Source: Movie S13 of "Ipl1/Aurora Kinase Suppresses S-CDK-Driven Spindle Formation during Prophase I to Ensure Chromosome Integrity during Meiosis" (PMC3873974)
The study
The authors use budding yeast (SK1 diploids) put into sporulation medium to undergo meiosis, and test how Aurora kinase (Ipl1), cyclin-dependent kinase and polo kinase (Cdc5) affect the spindle during meiotic prophase I and when the DNA damage response is active.

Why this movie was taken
It is a close-up of a single live cell of the triple mutant ipl1-mn dmc1Δ cdc5-mn. Ipl1 and Cdc5 are both depleted in meiosis; loss of Dmc1 leaves DNA breaks unrepaired, which activates the damage response. Imaging was at 30°C in a microfluidic chamber, from about 12 h in sporulation medium. Top left: 594 channel, H2B-mCherry (DNA). Top right: 527 channel, Tub1-GFP (tubulin). Bottom right: merge, DNA magenta, tubulin green. Bottom left: blank, scale bar 5 µm. The markers are taken from the companion movies and the channel labels. Frames are maximum intensity projections; 19 frames, clock 0 to 3 h, so about 10 min apart.

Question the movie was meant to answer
How do tubulin structures and the DNA behave over time in a cell lacking both kinases?

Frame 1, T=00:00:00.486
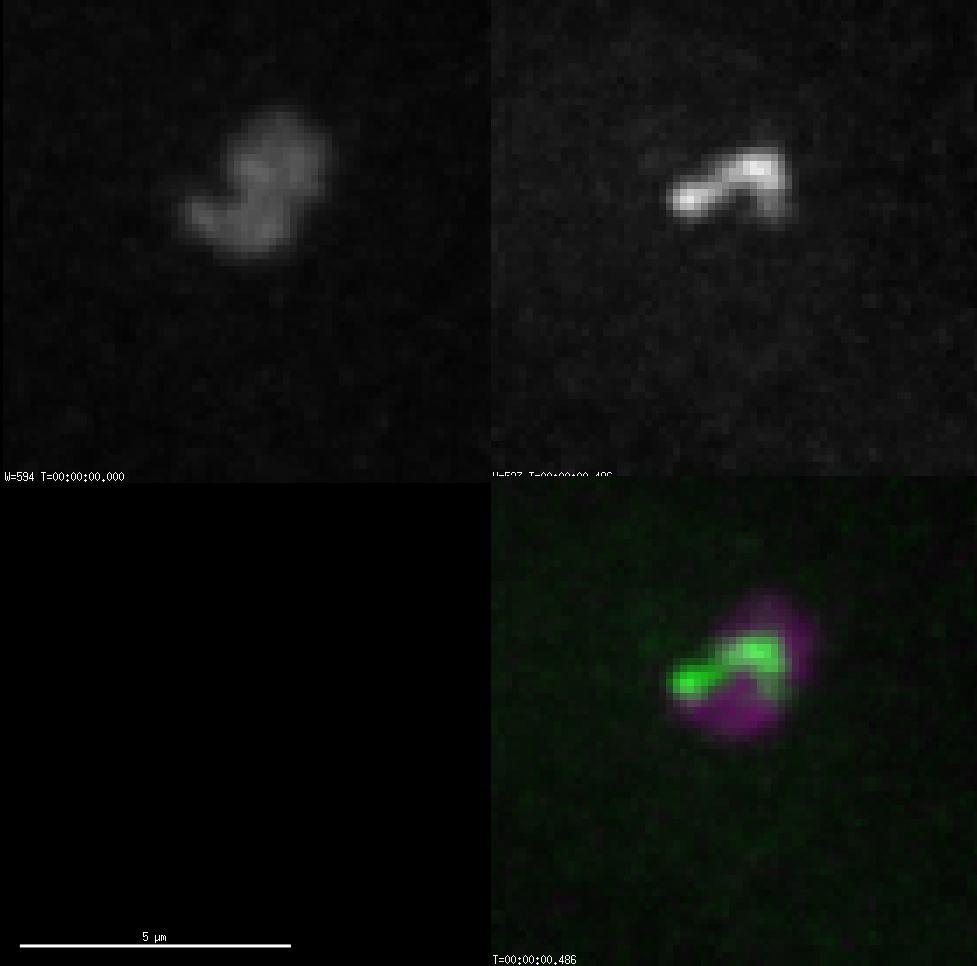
The system is the nucleus of one budding yeast cell in meiosis, seen through its chromatin (H2B-mCherry) and its microtubules (Tub1-GFP). Yeast nuclear envelopes stay closed, so microtubules grow from spindle pole bodies embedded in the envelope, inward toward kinetochores and outward into the cytoplasm. In normal prophase I, the duplicated pole bodies stay together while homologues recombine. Only after pachytene exit, when cyclin-dependent kinase and Cdc5 activity rise, do they separate and build a bipolar meiosis I spindle. Without Dmc1, breaks go unrepaired and the damage response should hold the cell in prophase. The experiment asks whether the tubulin array stays restrained when Ipl1 is depleted, and whether any spindle-like structure can form and persist without Cdc5.

The chromatin is still one undivided, bent mass about 3 µm long, so no nuclear division is evident. Yet the cell already has a substantial microtubule array: a rod of roughly 1.5 µm with a bright focus at one end and a broad bright region at the other, where it bends into a fainter arm across the DNA. This could be a short bipolar spindle with an extra microtubule bundle, or a bent array from unseparated poles. Pole bodies are unmarked, so one frame cannot decide.

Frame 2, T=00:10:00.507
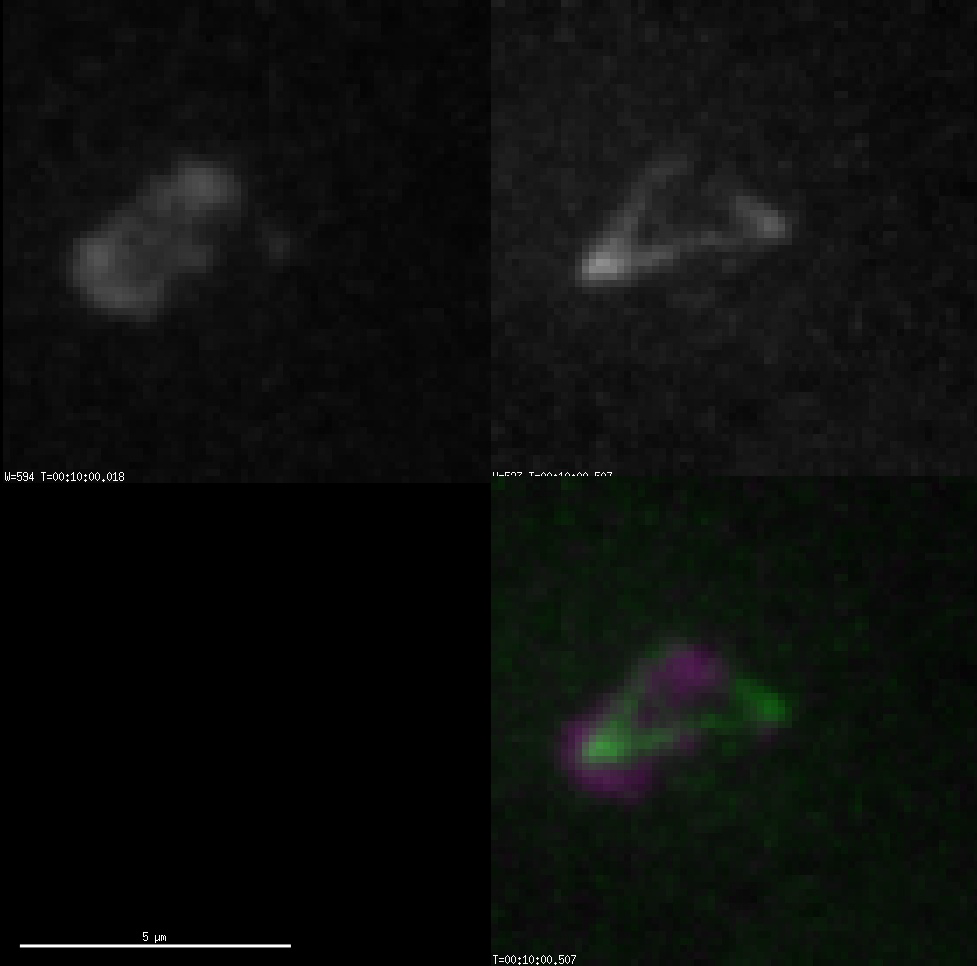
The microtubule array has opened into a longer, splayed structure with two bright tubulin ends, as if the poles have moved apart. The foci now lie about 3.2 µm apart, up from roughly 1.4 µm, joined by a thin bundle. This favours the earlier short bipolar spindle reading over unseparated poles, although a spindle tilted in the first projection would also have looked shorter. Each end also sends an arm along or toward the chromatin, so the array is not one compact spindle. If it is bipolar, outward sliding by kinesin-5 motors is the likely force, and little Cdc5 seems to be needed.

The chromatin has not divided into two masses. Most of it stays with one focus and along its arm, while only a faint H2B speck sits near the other. With little Ipl1 to correct attachments, kinetochores may be held mainly by one pole, but no kinetochore is marked. The dimmer tubulin could reflect microtubules spread over more length, some loss of polymer, or focus.

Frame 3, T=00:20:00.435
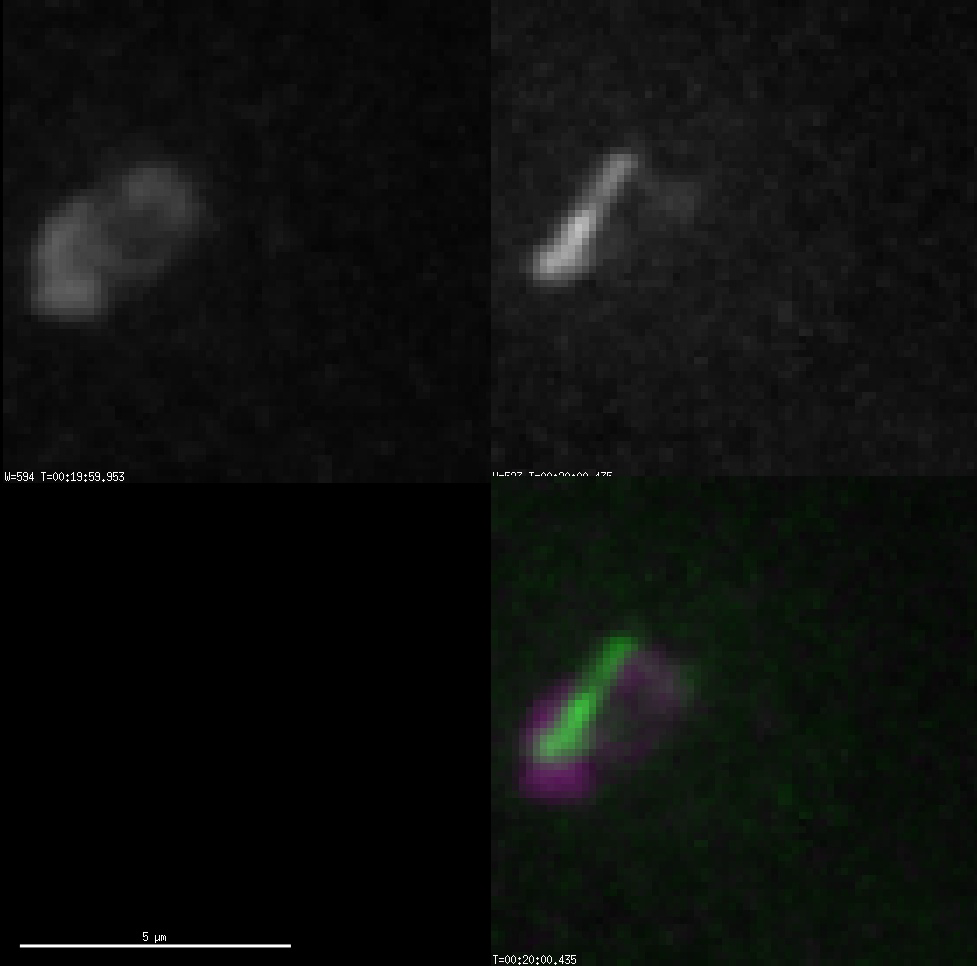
The splayed microtubule array has collapsed into a single, brighter rod about 2.6 µm long, so the separation of tubulin ends seen ten minutes ago was not steady spindle elongation. The outlying focus and its thin connecting bundle are gone, leaving only a diffuse patch of tubulin by the far side of the chromatin. That weakens my earlier case for a bipolar spindle being pushed apart by kinesin-5. The outer pole may have been drawn back in as the linking microtubules shortened, or the outer focus may have been a microtubule bundle that came apart. The rod is thick at one end and tapers toward the other, which fits a bundle growing from one side as well as a short bipolar spindle.

The chromatin remains one mass, densest around the rod's thick end, with a paler loop beside it, and the outlying H2B speck is no longer visible. Microtubules are therefore reorganizing within ten minutes without dividing the DNA. Low Cdc5 probably doesn't prevent this, but the array seems unstable.

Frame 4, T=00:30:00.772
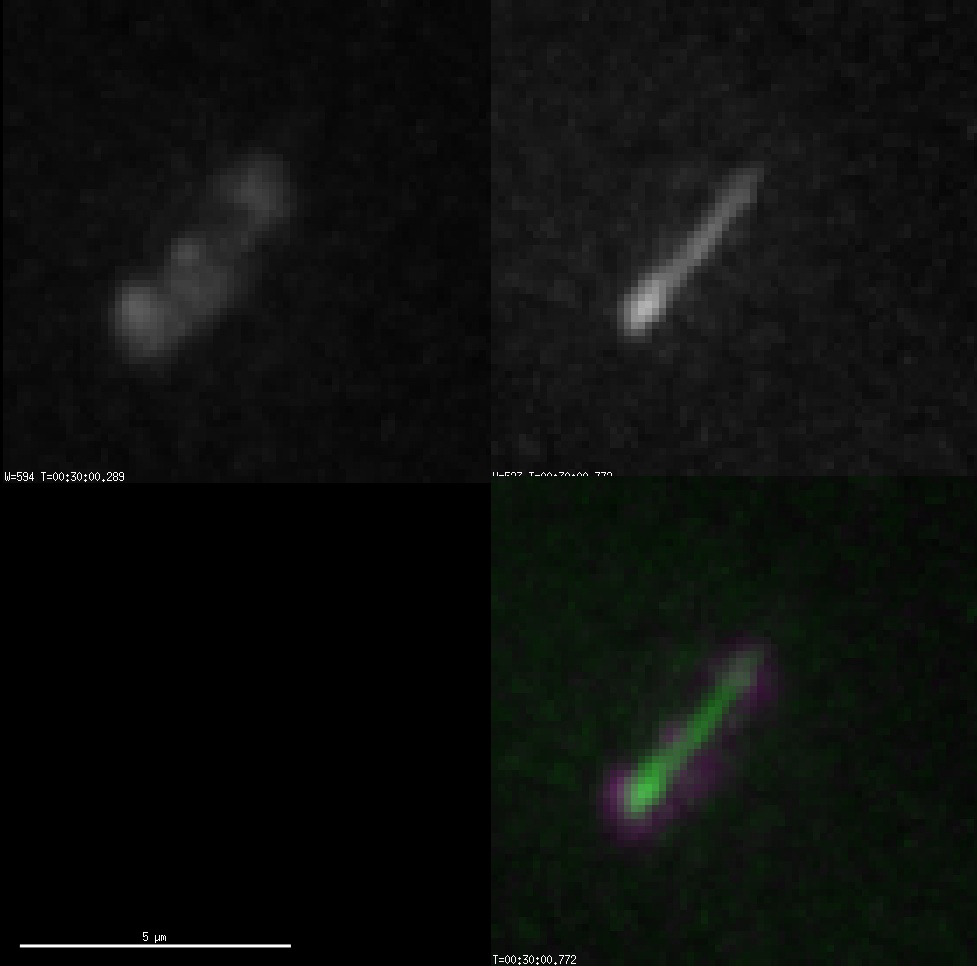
The microtubule array is now growing in length and stretching the chromatin along its axis. The rod has gone from about 2.6 to 3.7 µm in ten minutes, straight and thin, and the diffuse tubulin patch beside it is gone. A straight, stiff bundle fits antiparallel microtubules sliding apart, which partly restores the bipolar spindle reading. However, tubulin is concentrated at one end and tapers at the other, so a bundle growing from one pole and pushing on the closed nuclear envelope remains possible.

H2B has rearranged into unequal, connected lumps: the densest around the bright tubulin end, a dimmer one near the tapered end, and material between. The nucleus has not divided. Without Dmc1, homologues should lack crossover links, so they could probably spread toward different poles without an anaphase trigger. Low Ipl1 could favour the brighter pole by leaving wrong attachments uncorrected, but neither poles nor kinetochores are marked.

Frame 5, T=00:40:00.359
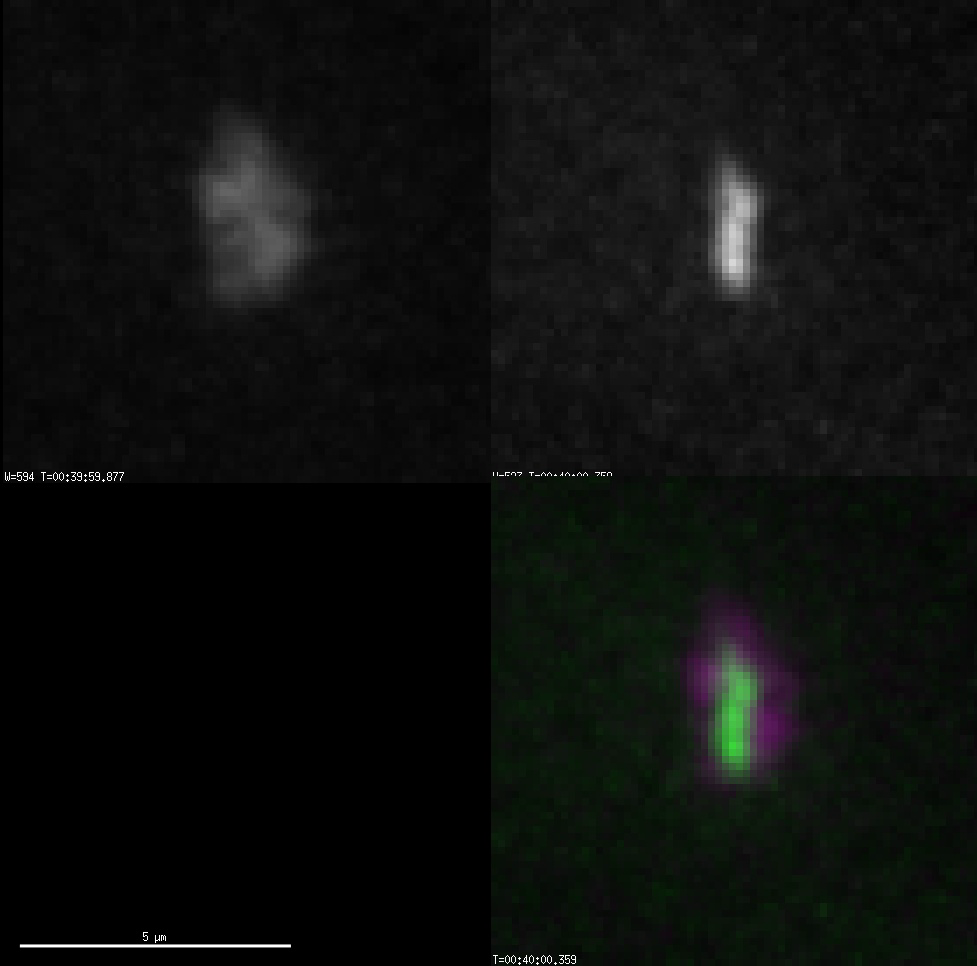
The microtubule array has shortened again and the stretched chromatin has drawn back together, so the elongation ten minutes ago was reversible and was not the start of anaphase. The rod has gone from about 3.7 to 2.6 µm, is thicker and brighter, and carries tubulin more evenly along its length. This fits a short bipolar spindle whose antiparallel microtubules have slid back into greater overlap, although growth from one pole isn't excluded. Tilt could shorten the projection, but the H2B lumps have also merged into one broader mass flanking the rod.

Chromatin now extends beyond one rod end, so that end is probably not pressing on the nuclear envelope. This is the second extension followed by collapse, which suggests that outward and inward forces are poorly balanced. Kinesin-14 or tension from chromatin and the envelope could pull inward. My suggestion that homologues were spreading toward different poles looks weaker, since no separation has lasted.

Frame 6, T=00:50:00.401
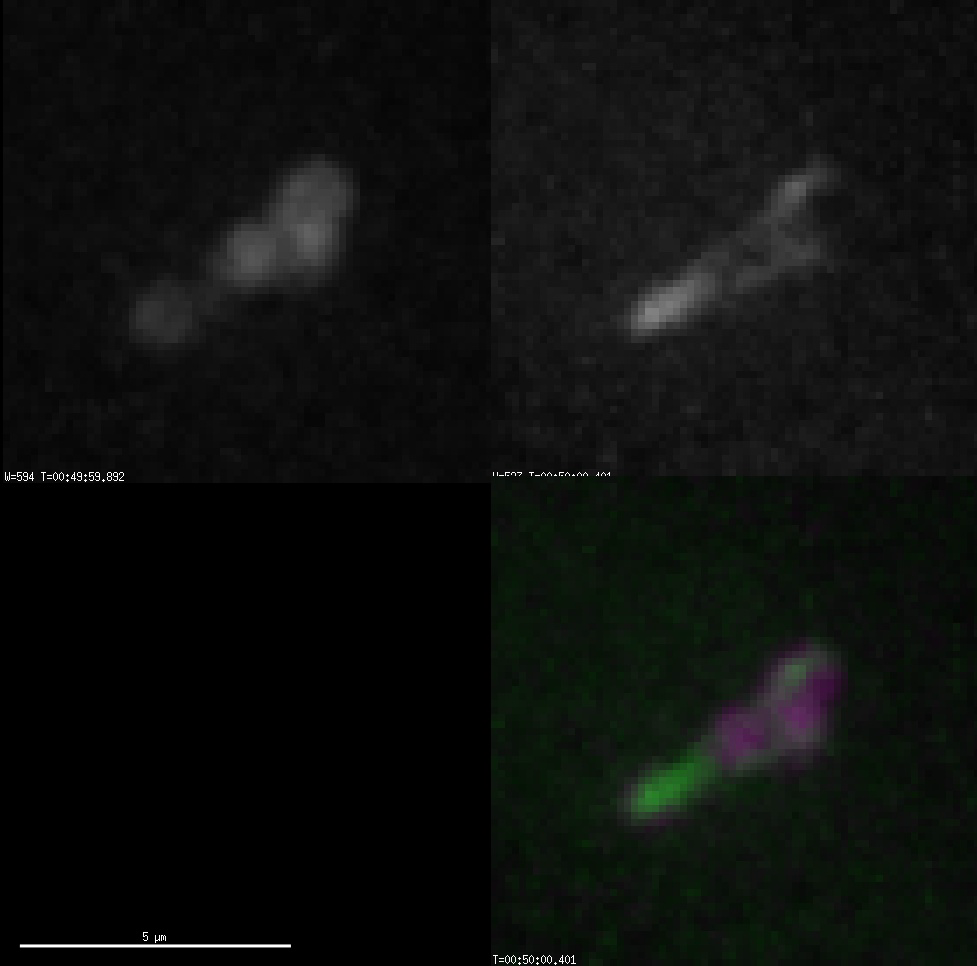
The microtubule array has extended for a third time, further than before, and is pulling or pushing the chromatin into unequal parts. It now spans about 4.9 µm, up from 2.6 µm, and has swung to a new angle. Such length makes sliding within a bipolar array plausible, but tubulin is concentrated in one thick end, while the other fans into two dim arms along the edges of the main chromatin mass. The arms may be separate bundles ending on different chromosomes or on the envelope, so the array is probably not one tightly cross-linked spindle.

A small H2B lump sits at the bright tubulin end, joined by only a faint strand to the larger, two-lobed mass. This revives uneven chromosome spreading, though earlier extensions reversed, so it isn't yet division. Most chromatin now lies away from the brighter end, which weakens my suggestion that low Ipl1 favours the brighter pole. The dimmer tubulin may simply be spread over more length.

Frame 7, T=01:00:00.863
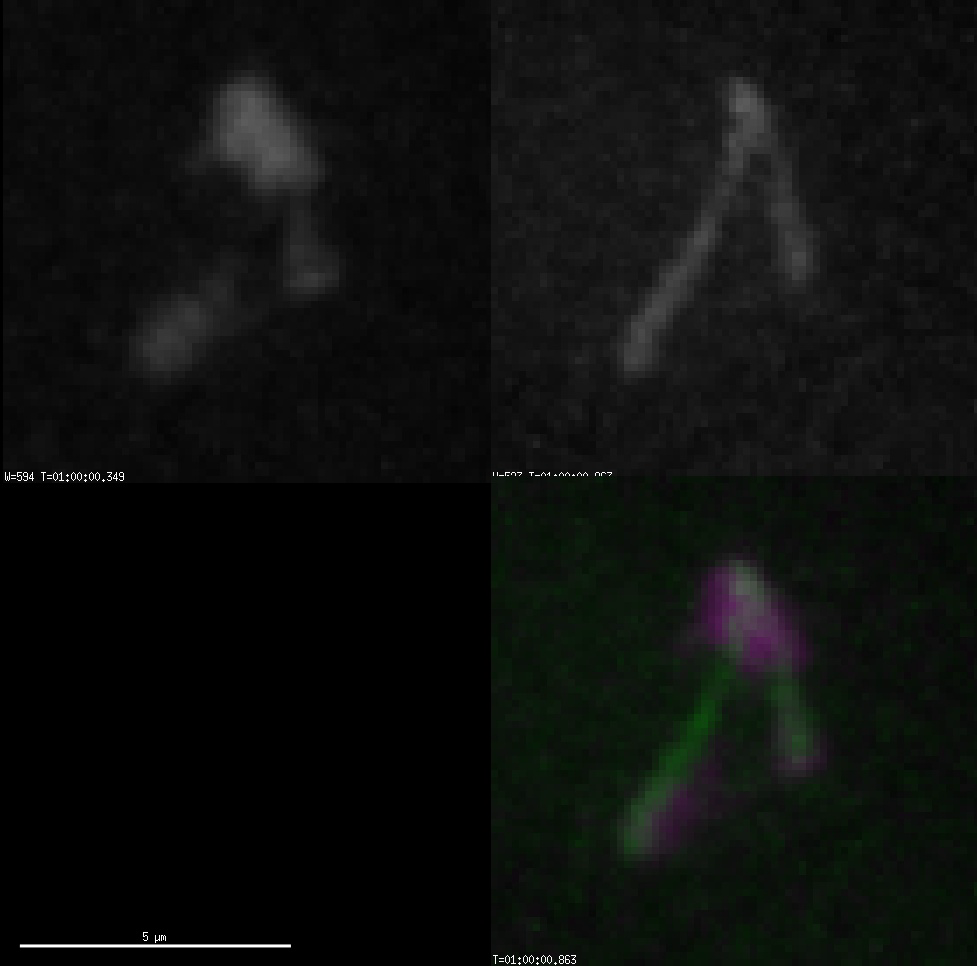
The microtubule array has kept extending instead of collapsing, and its two arms now carry chromatin apart. This is the first extension to outlast one ten-minute interval. Two thin bundles meet at one end: the longer has reached about 5.6 µm, while the other, about 3.8 µm, points into a different part of the nucleus. The H2B mass has split unevenly into three, the largest at the junction and a smaller one at or beside each arm's far end. The middle of the long bundle is almost bare of DNA.

The long bundle could be a bipolar spindle extended by antiparallel sliding, but three ends exceed the two poles expected, so at least one is probably a bundle tip without a pole. Chromatin along the short arm makes a purely cytoplasmic bundle unlikely. Without Dmc1-dependent crossovers, unlinked homologues could probably scatter this way without anaphase; a faint strand still links the short-arm mass to the largest one. Tubulin is now more even between ends, so the brighter end at 50 minutes was not a fixed feature.

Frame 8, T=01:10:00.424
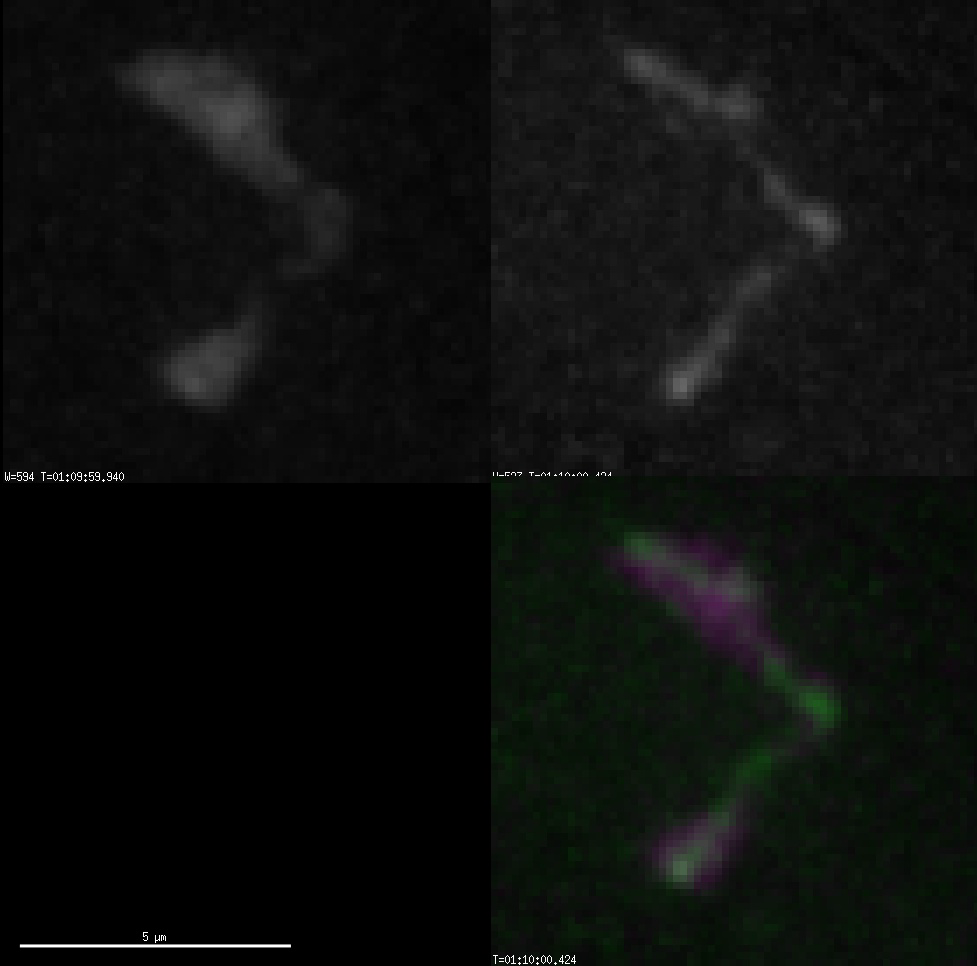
The microtubule array has stayed extended but rearranged, so its V-shaped junction was probably not a stable pole. The lower bundle no longer runs to the largest chromatin mass. It now leads toward a bright tubulin focus beside the small middle chromatin lump, from which a second bundle runs back to the large mass and kinks there. The whole path is about 9 µm, close to the two earlier arms combined, which suggests rearrangement more than net growth. The long bundle may have detached and been recaptured by the other arm, though rotation in projection could contribute. Dim stretches suggest separate segments rather than one continuous spindle.

The chromatin follows this bent path: a large, elongated mass, a weak middle lump, and a well-separated lower mass that now surrounds its bundle's end. Its fit to the bundles suggests that microtubules are shaping it, perhaps while confined by a bent nuclear envelope. Two intervals of separation strengthen the idea of lasting scatter, although faint H2B near the bend means complete division isn't established.

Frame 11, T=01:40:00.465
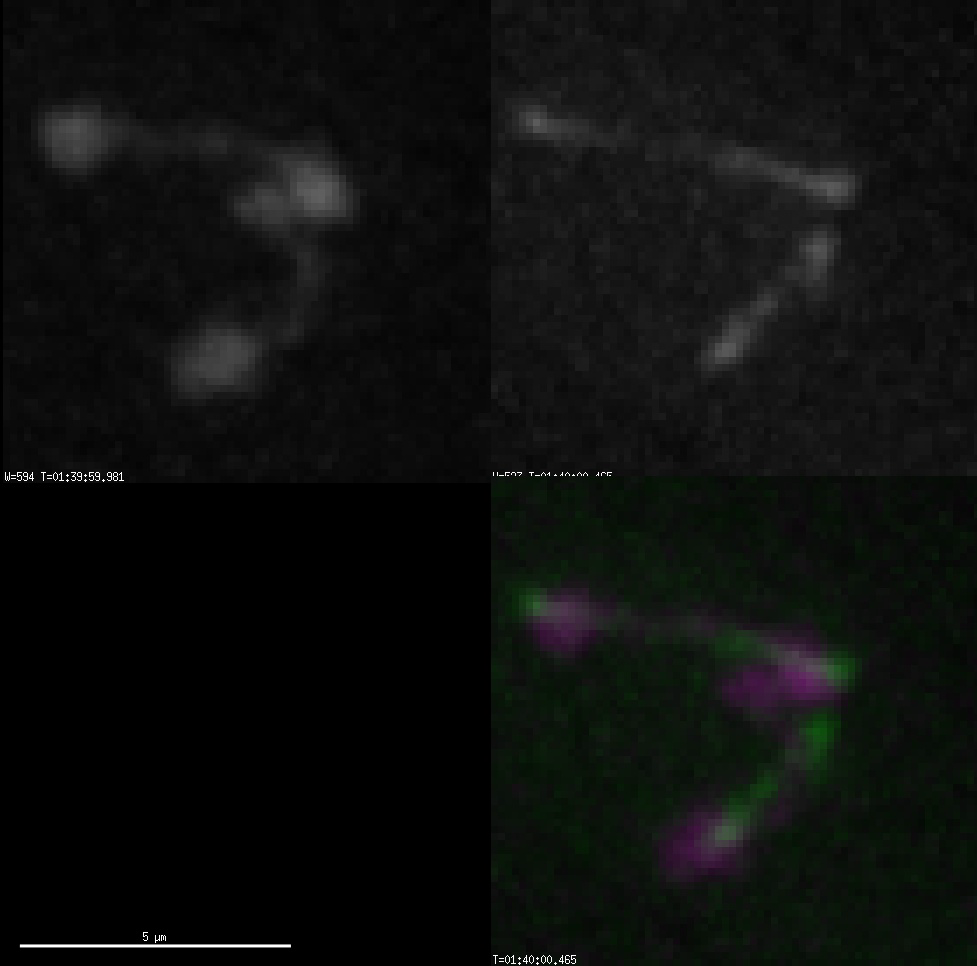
The cell now appears to be running two separate microtubule arrays within one cluster of connected chromatin. In the largest chromatin mass, tubulin first gathered into two bright foci about 1.1 µm apart, which then separated to about 3.4 µm and now 5.6 µm. As they moved apart, the mass stretched and split into two lumps joined by a thin H2B strand. Steady separation at roughly 0.2 µm per minute, with chromatin moving toward both ends, fits a bipolar spindle elongating by antiparallel sliding.

The bundle linking this array to the lower one was still there at 1:20 but gone by 1:30, when a small tubulin spot sat on the middle chromatin lump. By now that spot has gone and the lump lies beside the upper array's nearer end. The lower bundle persists, about 3 µm long. Four tubulin ends weaken my suggestion that the extra end was merely a bundle tip without a pole; extra poles from renewed duplication are possible, but unmarked. H2B strands still connect the lumps, so this remains chromatin scatter, not proven nuclear division.

